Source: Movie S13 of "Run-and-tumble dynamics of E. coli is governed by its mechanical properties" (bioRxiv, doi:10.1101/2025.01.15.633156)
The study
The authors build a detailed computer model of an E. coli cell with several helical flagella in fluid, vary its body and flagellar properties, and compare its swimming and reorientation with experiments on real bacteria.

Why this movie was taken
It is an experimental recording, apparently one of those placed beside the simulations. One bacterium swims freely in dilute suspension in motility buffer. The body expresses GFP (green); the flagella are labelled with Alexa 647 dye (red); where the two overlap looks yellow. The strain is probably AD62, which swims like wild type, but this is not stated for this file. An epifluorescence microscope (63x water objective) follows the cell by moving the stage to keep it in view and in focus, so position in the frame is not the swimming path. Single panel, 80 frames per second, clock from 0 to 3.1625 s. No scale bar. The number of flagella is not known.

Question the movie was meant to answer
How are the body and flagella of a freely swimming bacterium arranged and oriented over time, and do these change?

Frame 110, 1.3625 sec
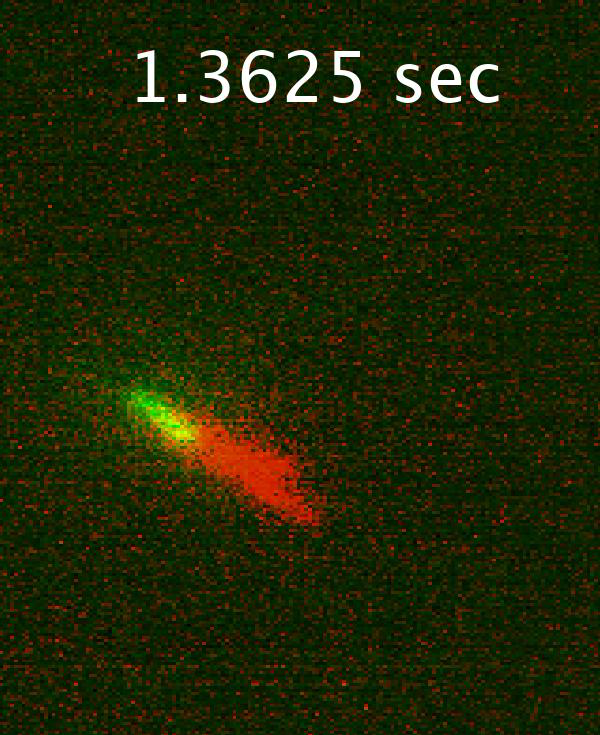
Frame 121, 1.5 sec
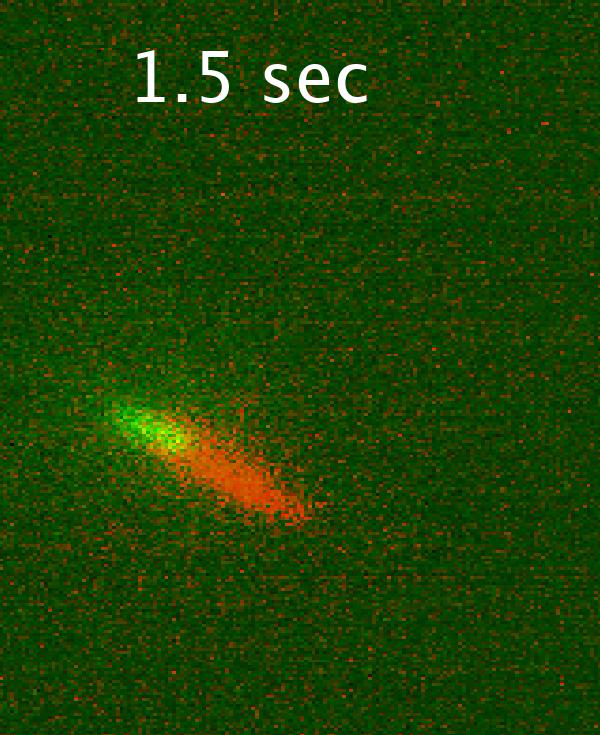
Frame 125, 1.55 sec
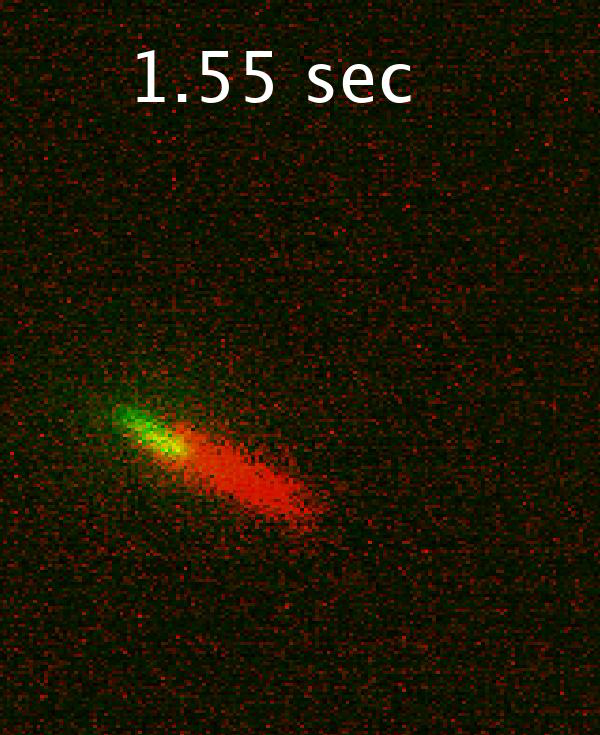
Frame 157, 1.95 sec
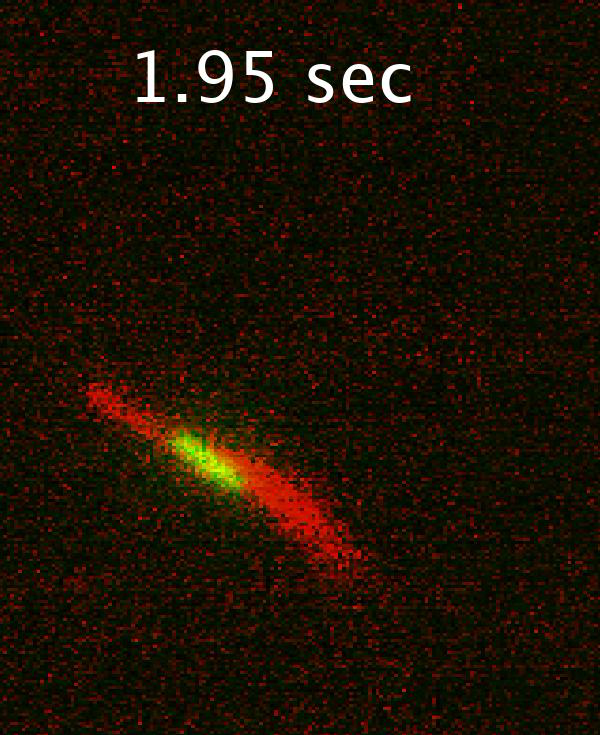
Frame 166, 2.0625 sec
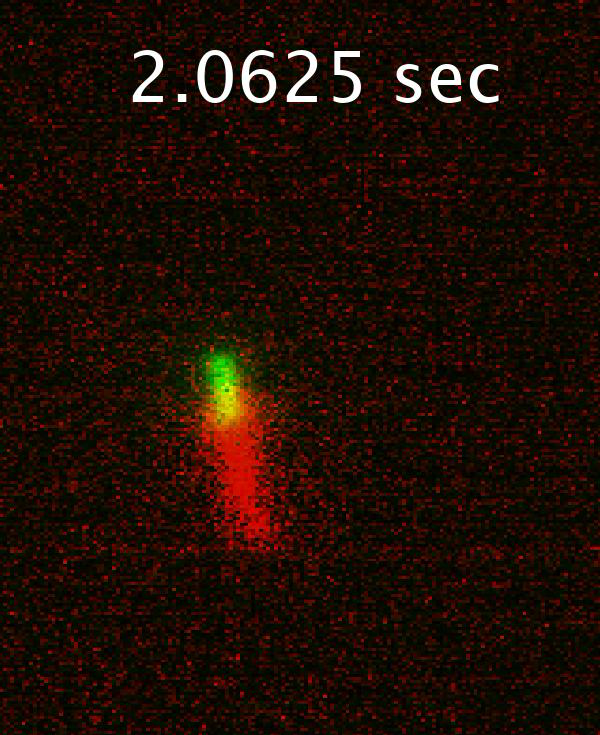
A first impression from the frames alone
Body may flip end for end against a bundle that holds its heading, so the old rear pole becomes the front. Seen: at 1.7125 s the bare pole points away from the bundle. At 1.8 s the body lies across the tail, with both Alexa 647 groups meeting at one pole and the other pole bare. At 1.8875 s the bare-looking pole points roughly the same way as the bundle: the thin strand leaves the opposite pole and the bundle emerges from beneath the body, closer to that same half. At 1.95 s the body is collinear again while the main bundle has turned much less. Inference: the bare pole swung continuously through something near 180 degrees. The notes reported almost no net body reorientation and 'the same pole', but an axis angle alone cannot detect a polarity swap. The swap would also explain the filament ahead of the body simply: it stayed rooted at the old rear pole, which now points forward. A heading-based tumble angle would then miss a large body rotation. Overlap shading is only a weak pole marker, and most frames between the sheets need checking.

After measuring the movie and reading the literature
Tumbling bacterium probably swings sideways and back, unflipped
In one tumble of one bacterium the body swung across its tail, pointed nearly along the line of sight, and then realigned, and where dye covers the body before and after suggests the same end led both times, although no marker of the ends exists to prove it.

An E. coli cell swims with flagella gathered behind it; in a tumble some filaments leave the bundle and the body is pushed off course. The first reader, from widely spaced stills, suggested that in this tumble the body turned end for end inside a bundle that kept its heading. This concerns one tumble of one cell. There is no pole marker, so a flip can be made unlikely but not excluded.

The body does leave the bundle axis, lie across it and realign, while the bundle turns far less. The axis tilts from 135 to 106 degrees, passes nearly end-on at frame 140, reappears at 44-66 degrees and comes back through 82 and 134 to 158. Read the short way, it swings over and back. But a rod seen end-on can emerge either way, and a path search rated the same-pole and swapped-pole histories equally smooth.

Several cues cannot settle it. Shading of the body by red dye, which prompted the idea at 1.8875 s, reverses within a few frames while the pole is followed: the front pole is the redder in 5 of 18 frames. Body roll is a likely cause (inference). The stray strand's entry point is split, three fits in the front part and three in the rear after frame 140. Green intensity asymmetry is not conserved, but tilt and focus change too.

The test with most power uses the steady runs. Flagellar roots are fixed, so a flip should mirror the profile of red along the body. Before the tumble it reaches half height at 0.36 of body length from the front (46 frames); a flip predicts 0.64. Afterwards it is 0.43, 0.41 and 0.37 in three intervals (30 frames), each closer to no flip (RMS 0.02-0.07 against 0.25-0.31). Another cell gives 0.20-0.26, also kept across its tumble. The assumption is that red over the body tracks where filaments are rooted; this is untested.

So the likeliest account (87%) is an ordinary tumble with the same end leading. The strand ahead of the body is real, but its root is undecided; it folds back at frames 162-165.

S1 is part of this movie and S14 is identical to S11 in five frames compared, so only S11 gave an independent tumble. A simulated tumble, S12, appears to swing and return similarly. The passages and figures read neither show nor mention this event. Published pole reversals in E. coli occur in jammed, stuck or curly-flagella cells. I put a flip at 8%.

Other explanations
A. End-for-end flip hidden in the end-on passage at f140 (about 8%). For: as cheap in motion as no flip; f145, f146 and f148 strand entries; GFP asymmetry not conserved. Against: the after-profiles match no-flip better in 3 of 3 intervals. It survives if red on the body does not track root position.
B. No body flip, but flagella re-gather at the other pole (about 2%). For: reported in jammed E. coli (PMC7326100). Against: the bundle stays on one side; only the thin strand moves forward.
C. No flip, strand rooted near the front pole (about 3%). For: f148, 152, 153, 156 and 159 look so. Against: f150 and f162-163, where it passes a bare front pole. Not decided by the entry fits.
D. Splice, channel lag or display scaling (<1%). Scaling varies, but the swing is continuous in green alone, and S1 matches this movie's earlier frames at 5 of 5 tested.

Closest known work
Nearest: PMC12173490 (opened, keyword passages), the published source: same tumbling and body wobble, body rotation 23+-8 Hz cited, compatible with shading that alternates over a few 12.5 ms frames. Nothing is left as new beyond one well-resolved example.
PMC7326100 (opened, passages): E. coli reversals with filaments rolling to the old head, with or without large body rotation. Same: leading pole changes. Differs: jammed, near-surface, delta-cheY; not a free tumble.
PMC7522084 (opened, passages): 180-degree reversals without body reorientation (stuck wild type, viscous medium) and forward-backward swimming in a curly-flagella strain. Differs: the body does not turn.
PMC8291660 (opened, passages): model of tumble reorientation; no end swap in passages read.

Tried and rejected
Single-frame shading as pole marker: front redder in 5 of 18 (pole discs) or 3 of 18 (thirds) frames with the pole tracked. GFP asymmetry as pole marker: -0.057 before, near 0 after, mixed with tilt and defocus. 3D path search: no power. Strand-entry fits: split 3 to 3 after f140, and unstable where strand and axis are near parallel. Front-bare fraction 0.45 vs 0.45: weak alone, since a mid-body value is nearly its own mirror image; replaced by the mirrored-profile test. Automatic front/rear choice failed in f149-163 (-0.44). A check failed on an import.

